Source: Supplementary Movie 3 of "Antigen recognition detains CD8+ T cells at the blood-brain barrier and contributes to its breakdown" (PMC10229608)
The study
The authors use primary mouse brain microvascular endothelial cells (pMBMECs) as a blood-brain barrier model, and live mice, to ask how antigen presentation on endothelial MHC class I affects CD8+ T cells.

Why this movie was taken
It films in vitro activated (effector) OT-I CD8+ T cells, whose receptor recognises the ovalbumin peptide SIINFEKL, superfused over TNF-α/IFN-γ-stimulated pMBMEC monolayers. Four panels: left, wild-type pMBMECs; right, B2M KO pMBMECs, which lack functional MHC class I; top, pulsed with control VSV peptide, which OT-I cells do not recognise; bottom, pulsed with SIINFEKL. Grey is phase contrast; orange-red is T cell fluorescence (probably tdTomato). Yellow arrow: flow direction. The authors' circles label behaviour: green probing, orange crawling, blue diapedesis (crossing the endothelium). White arrowheads are not explained in the text available. One image every 10 s, clock in min:s, 00:00 to 29:50. The methods give 5 min of low shear (0.1 dyn/cm²), then 25 min at 1.5 dyn/cm². Scale bars 50 µm.

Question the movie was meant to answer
Does the behaviour of effector T cells on the endothelium under flow depend on the peptide and on endothelial MHC class I, and if so how?

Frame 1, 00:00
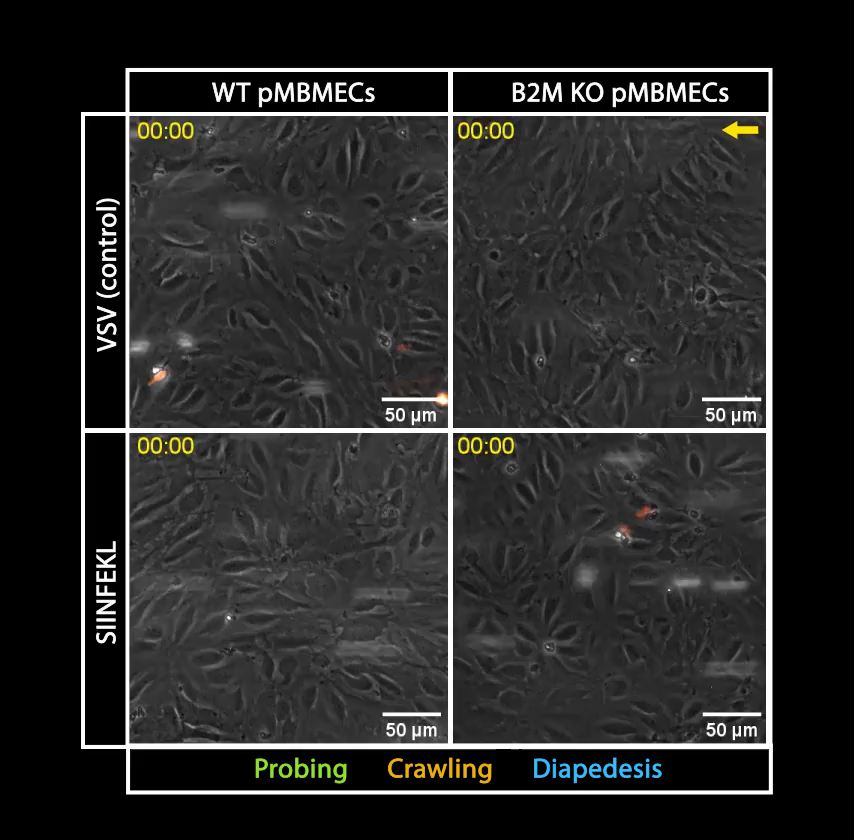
Each chamber recreates the inner wall of a brain microvessel: a confluent sheet of spindle-shaped endothelial cells facing flow that carries effector OT-I CD8+ T cells. TNF-α/IFN-γ mimics inflammation. In such endothelium these cytokines are known to raise ICAM-1 and VCAM-1, which hold T cells through LFA-1 and VLA-4, and IFN-γ also raises MHC class I. Chemokine-triggered integrin activation normally lets a captured T cell arrest, polarise, crawl, often against flow, and then cross at or near a junction. The T cell receptor adds a second input: SIINFEKL on endothelial MHC class I could act as a stop signal and trigger killing of the presenting cell. VSV peptide removes recognition but leaves MHC class I in place, while B2M loss removes the presentation itself, so the four panels separate adhesion from antigen recognition.

At 00:00 the system is at the start of capture, presumably under low shear. Most T cells in view are still in the stream, smeared along the flow axis because they move during the exposure. Only a few compact fluorescent cells lie at the endothelium, in WT/VSV and B2M KO/SIINFEKL, and one frame cannot show whether they have arrested. All four monolayers look continuous, and no behaviour is circled yet, so these uneven early numbers say nothing about antigen.

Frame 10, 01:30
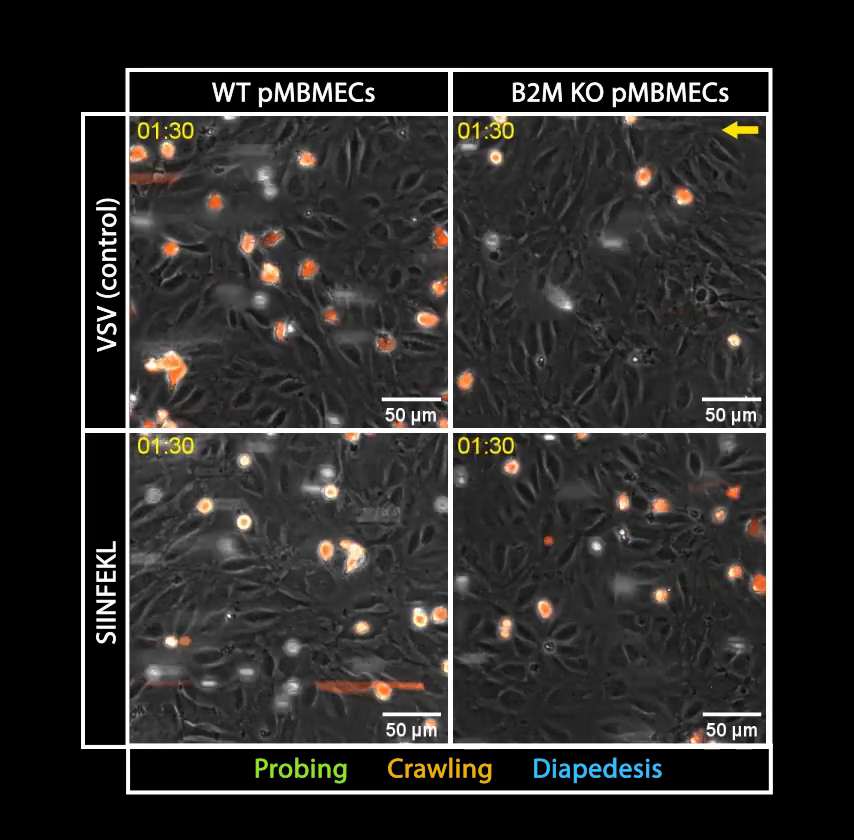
Effector T cells are now being captured from the flow in all four chambers. Several keep their place across successive images while others stream past, as expected of integrin-mediated arrest, probably LFA-1 and VLA-4 on endothelial ICAM-1 and VCAM-1. Because OT-I cells also settle on both B2M KO monolayers, and on WT cells with VSV peptide, initial capture does not require SIINFEKL recognition or functional endothelial MHC class I.

On WT/VSV, where cells landed earliest, some have gone from round and phase-bright to flatter and darker within about a minute, so they are spreading against the endothelium. Several neighbours there have also gathered into a clump, perhaps by T cell–T cell adhesion. Most cells on WT/SIINFEKL are still round with bright rims, but they arrived later, so this need not reflect antigen. B2M KO/VSV has the fewest cells and also filled late; uneven delivery could explain these numbers. Some attached cells on WT/VSV and B2M KO/SIINFEKL already shift by 5–10 µm in 40 s, possibly the first crawling, but too few cells have landed to compare conditions. No behaviour is circled, and crossing is not evident.

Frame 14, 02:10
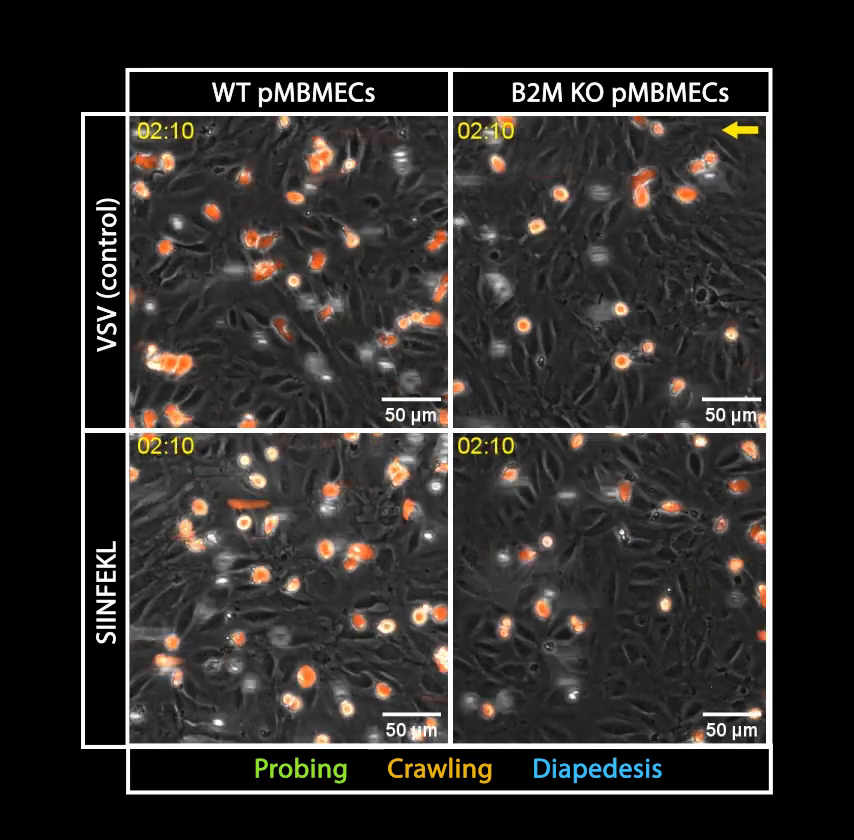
The effector T cells are still accumulating by firm arrest, and on endothelium they cannot recognise those already captured are starting to crawl. The largest gains in cell number are on WT/SIINFEKL and B2M KO/VSV. The early shortage on B2M KO/VSV therefore looks like late delivery, not failed adhesion, and arrest without functional MHC class I is clearly efficient.

On WT/VSV and both B2M KO monolayers, the median tracked cell covers about 8 µm per minute, with small, smooth steps in many directions, including upstream. Flow could not produce that spread of directions, so actin protrusion on integrin anchors is the likely motor. On WT/SIINFEKL, the dozen cells tracked so far move only about 2 µm per minute. They share the same low shear, so antigen is already a candidate cause, but the numbers are small.

Some WT/SIINFEKL cells that were round and bright-rimmed have darkened and flattened while staying in place, so spreading also begins on antigen-presenting endothelium; a neighbour that landed equally early remains round. No behaviour is circled, and no crossing is evident.

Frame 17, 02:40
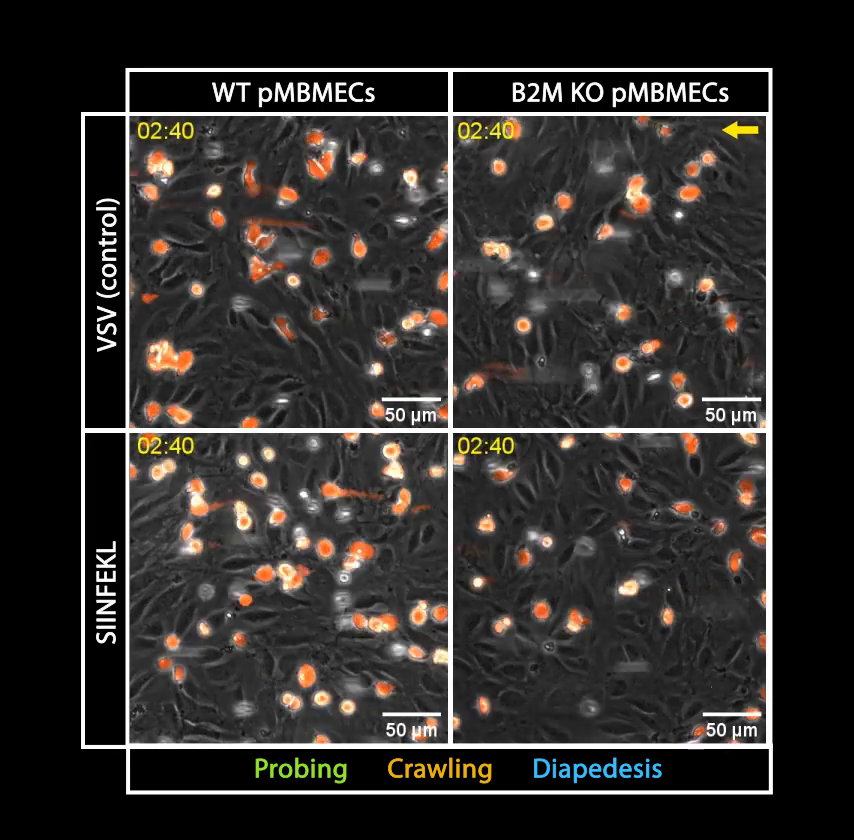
Firm arrest continues, and crawling is now plain wherever the T cells cannot recognise SIINFEKL on the endothelium. On WT/VSV, one cell moves steadily upstream while others travel across or down the flow, and on both B2M KO monolayers most tracked cells also keep moving, at a median of about 6–10 µm per minute. One compact WT/VSV cell stretches across the flow while holding its place; flow would drag it out along the stream, so this is probably active polarisation by actin-driven protrusion.

On WT/SIINFEKL, by contrast, cells stay compact and move about 2 µm per minute. Recent arrival and low shear do not explain this well, because B2M KO/VSV cells also landed late, under the same planned shear, and crawl freely. A T cell receptor stop signal is therefore a reasonable guess.

New arrivals on WT/SIINFEKL lodge beside arrested cells, building pairs and a short row within 10–20 s. T cell–T cell contact or slower flow around attached cells may help, but a new clump on B2M KO/VSV argues that clustering does not require antigen presentation. Crossing is not evident.

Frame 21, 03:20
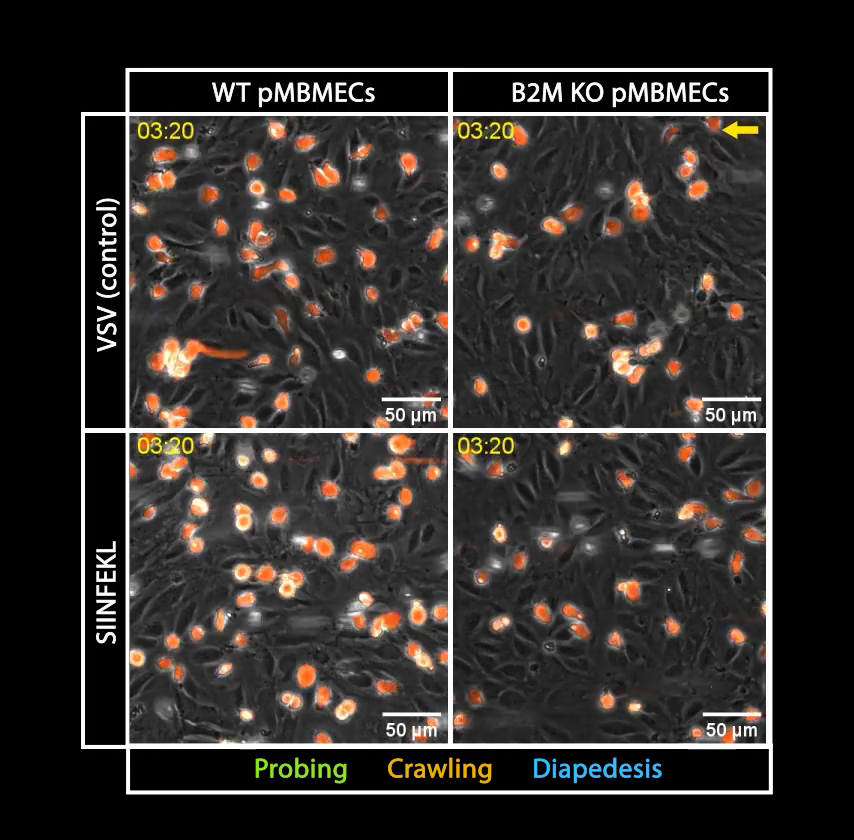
Firm arrest continues in all four chambers, and T cells that have already arrested now offer landing sites to others. On WT/VSV, incoming cells run into the upstream side of the existing clump and lodge there. On B2M KO/VSV, a lone cell becomes the core of a cluster within about 20 s. Contact between activated T cells, perhaps LFA-1 binding ICAM-1 on a neighbour, probably helps; this clustering needs no SIINFEKL recognition.

Between landings, T cells without recognition keep crawling: about two thirds or more of those tracked on WT/VSV and both B2M KO monolayers move over 5 µm per minute, against about one in six on WT/SIINFEKL. Loss of motility thus needs the peptide and functional MHC class I together, as a T cell receptor stop signal would.

Spreading is quick but uneven. Several bright-rimmed WT/VSV cells darken and flatten within 20–40 s, and the cell stretched across the flow there has become compact again, so its polarisation was transient. Many WT/SIINFEKL cells stay round, but one B2M KO/VSV cell also stays round throughout, so slow spreading alone is not antigen-specific. No crossing is evident.

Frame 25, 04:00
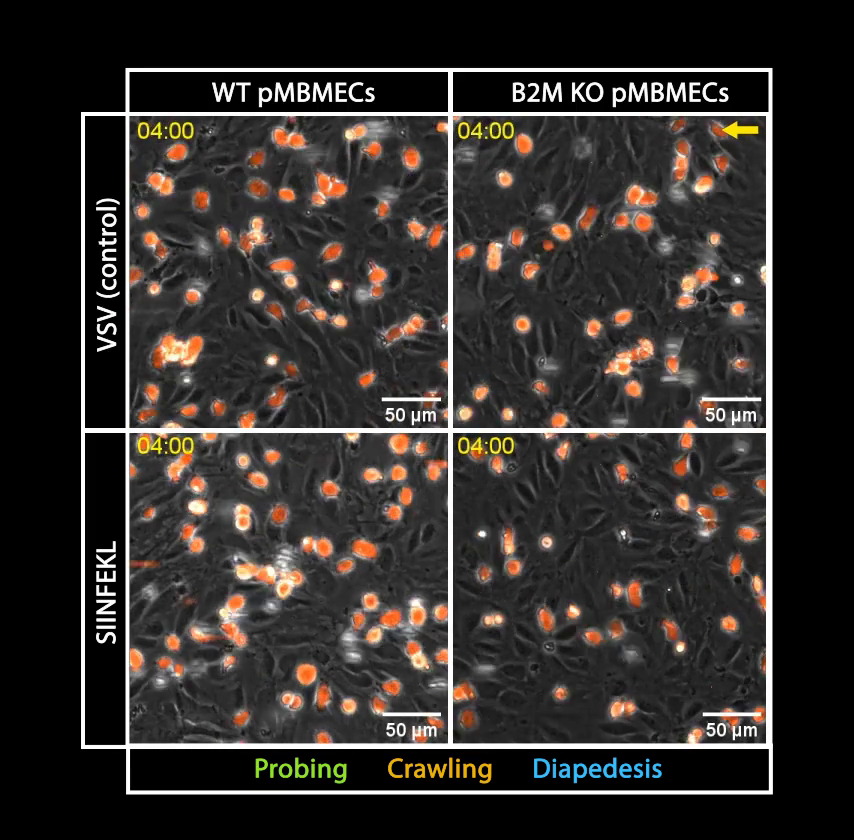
Arrested T cells keep crawling where they cannot recognise SIINFEKL, and the contrast with antigen-presenting endothelium is now clear in dozens of cells. On WT/VSV, an elongated cell draws in its downstream end as its front advances upstream, ending up about 10 µm against the flow while a round neighbour holds its place. Another WT/VSV cell moves across the flow and meets a neighbour. On B2M KO/VSV, two neighbouring cells also move steadily upstream by roughly 10–15 µm. Flow cannot push cells that way, so actin protrusion and integrin attachment turnover probably drive this motility, which needs neither antigen nor functional endothelial MHC class I. In other work, effector CD4+ T cells also crawl with and against flow on inflamed spinal cord vessels, relying on endothelial ICAM-1 and ICAM-2 (PMC6970977).

The typical cell covers about 8 µm per minute on WT/VSV and on both B2M KO monolayers, but only about 1.5 µm on WT/SIINFEKL, including cells already flattened. A few cells without recognition also stay fixed and round, so stillness in one cell proves nothing. Spreading continues, and no crossing is evident.

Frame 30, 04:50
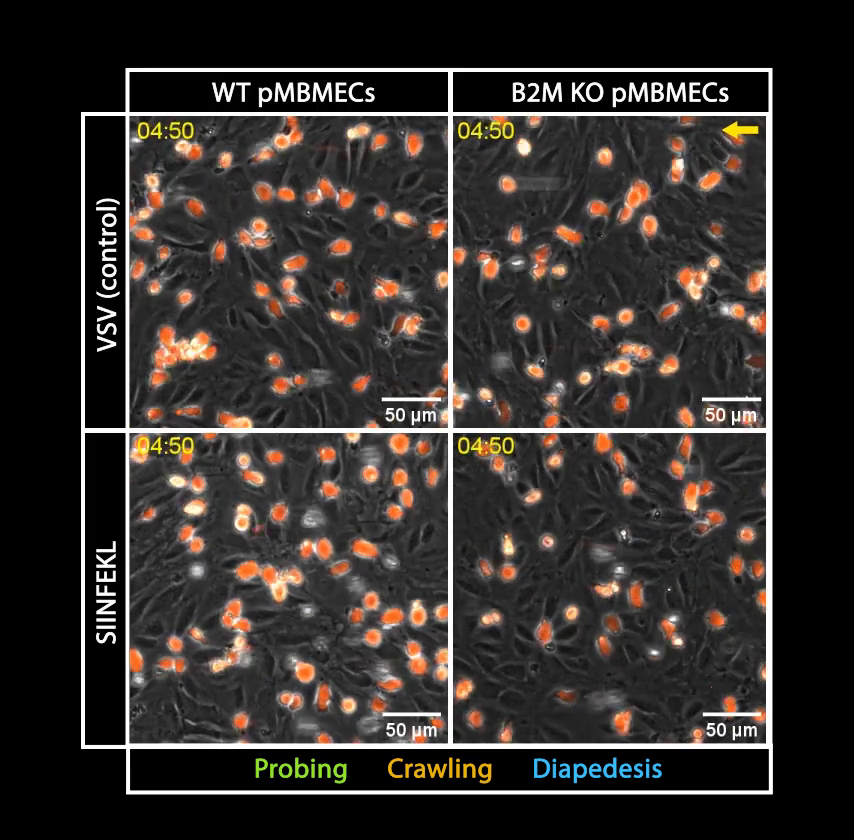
The antigen-dependent contrast in motility persists, while shear is presumably still low. On WT/VSV, two neighbouring T cells advance steadily upstream by roughly 10–12 µm, and the trailing one closes on the other. A compact group nearby also loosens into separate cells, so T cell–T cell contacts there are reversible. On WT/SIINFEKL, by contrast, most isolated cells and pairs stay within a few micrometres of where they were; about one in eight moves more than 5 µm in a minute.

On B2M KO/SIINFEKL, about half of the tracked cells move that far, upstream, downstream or across the flow, and on WT/VSV and B2M KO/VSV about two thirds do. The same peptide without functional endothelial MHC class I therefore permits crawling, which supports a T cell receptor stop signal on WT/SIINFEKL, probably through strengthened LFA-1 adhesion. The fixed, round B2M KO/VSV cell still shows that immobility alone does not prove recognition.

A round WT/VSV cell darkens almost in place within about 30 s, consistent with spreading; crossing is not established.

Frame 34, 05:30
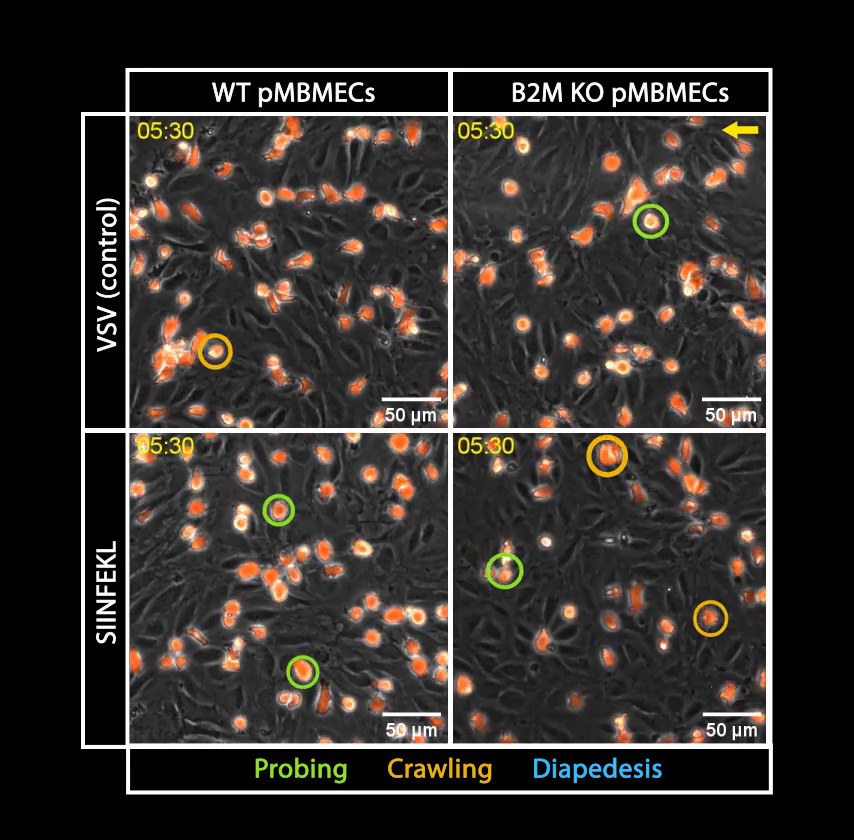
The T cells are probably now meeting physiological shear: from 05:00 most of the stream of free-flowing cells disappears, matching the planned switch to 1.5 dyn/cm². Most arrested cells hold on in every chamber, so integrin adhesion made at low flow is already strong enough on endothelium lacking functional MHC class I. A few pale, compact cells disappear, including one on WT/SIINFEKL, probably because they were weakly attached.

Crawling also survives the switch. On B2M KO/VSV, one cell moves steadily upstream by about 12 µm in 40 s, which needs active traction against greater drag.

The first labels fit the motility contrast: two probing cells on WT/SIINFEKL barely move, while crawlers are marked on WT/VSV and B2M KO/SIINFEKL. Yet probing cells are also marked on both B2M KO monolayers; the one on B2M KO/VSV rounds up nearly in place. Probing therefore does not require recognition; antigen may instead prolong it. These are selected examples, and no diapedesis is marked.

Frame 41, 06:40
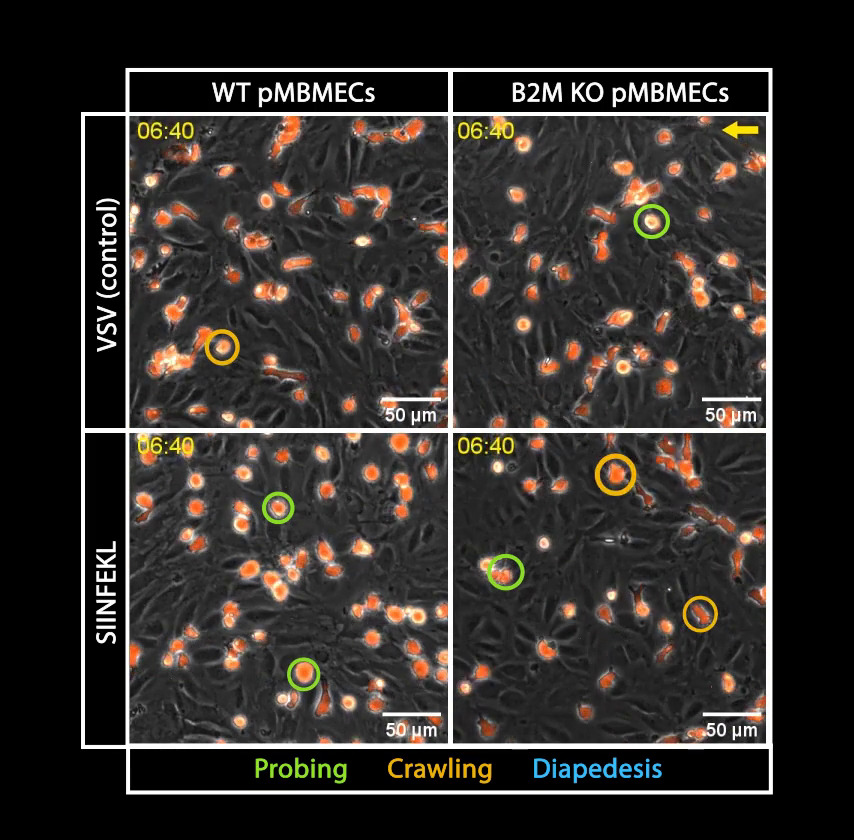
Under what is probably now full shear, T cells that cannot recognise SIINFEKL on the endothelium keep crawling, though fewer do so than before the switch: about half move over 5 µm per minute, against about one in fourteen on WT/SIINFEKL. On WT/VSV, several stretch into long, dark, flattened shapes, one roughly 35 µm long, and the marked crawler gains about 6–7 µm upstream. On B2M KO/VSV, a clump loosens as cells work their way out of it, leaving one round, bright-rimmed cell in place. On B2M KO/SIINFEKL, one marked cell travels about 17 µm, mostly across the flow, while the other elongates and moves about 10 µm downstream.

WT/SIINFEKL cells keep almost the same arrangement; both marked probers shift only a few micrometres. Because the shear protocol is shared, this strengthens the stop-signal reading, probably sustained T cell receptor signalling. Fixed probers persist on both B2M KO monolayers.

One WT/VSV cell has gone from bright-rimmed to a dim, spread, dark-edged body with a small bright cap, which would fit early passage beneath the endothelium. No diapedesis is marked, so this remains a guess.

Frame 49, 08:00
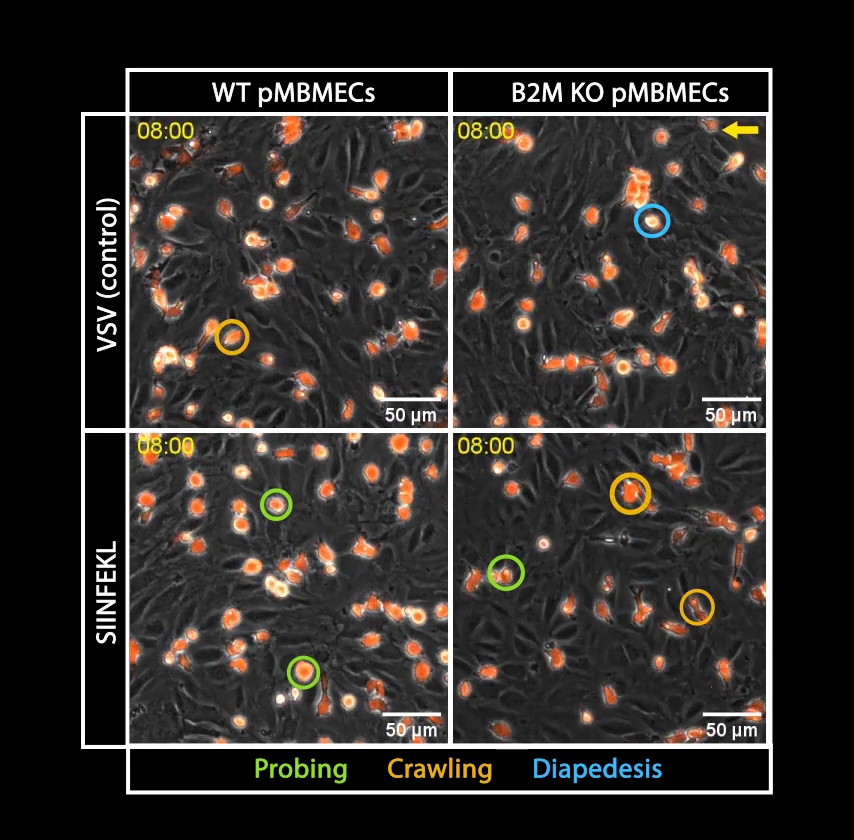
The first labelled diapedesis occurs on endothelium that neither presents SIINFEKL nor has functional MHC class I. At 07:30 a B2M KO/VSV cell marked as probing is relabelled as crossing without leaving its site, so this probing probably located an exit point. Its body stays largely phase-bright through 08:00, suggesting most of it still lies above the monolayer. A stationary cell can therefore be preparing to cross, not only stopped by antigen. The circles show only examples: a few unmarked WT/VSV neighbours have become dim and flat with dark outlines, as expected of T cells slipping beneath the endothelium.

T cells without recognition keep exploring. The WT/VSV crawler moves about 11 µm obliquely upstream, and one B2M KO/SIINFEKL crawler moves about 20 µm upstream and across the flow; the other shifts less while reshaping. Several B2M KO/VSV cells move across the flow into a row of neighbours.

WT/SIINFEKL cells largely keep their arrangement, with both probers within a few micrometres of their sites, still consistent with a T cell receptor stop signal. A pair there turns rounder and brighter-rimmed, perhaps by retracting from the surface; death cannot be judged.

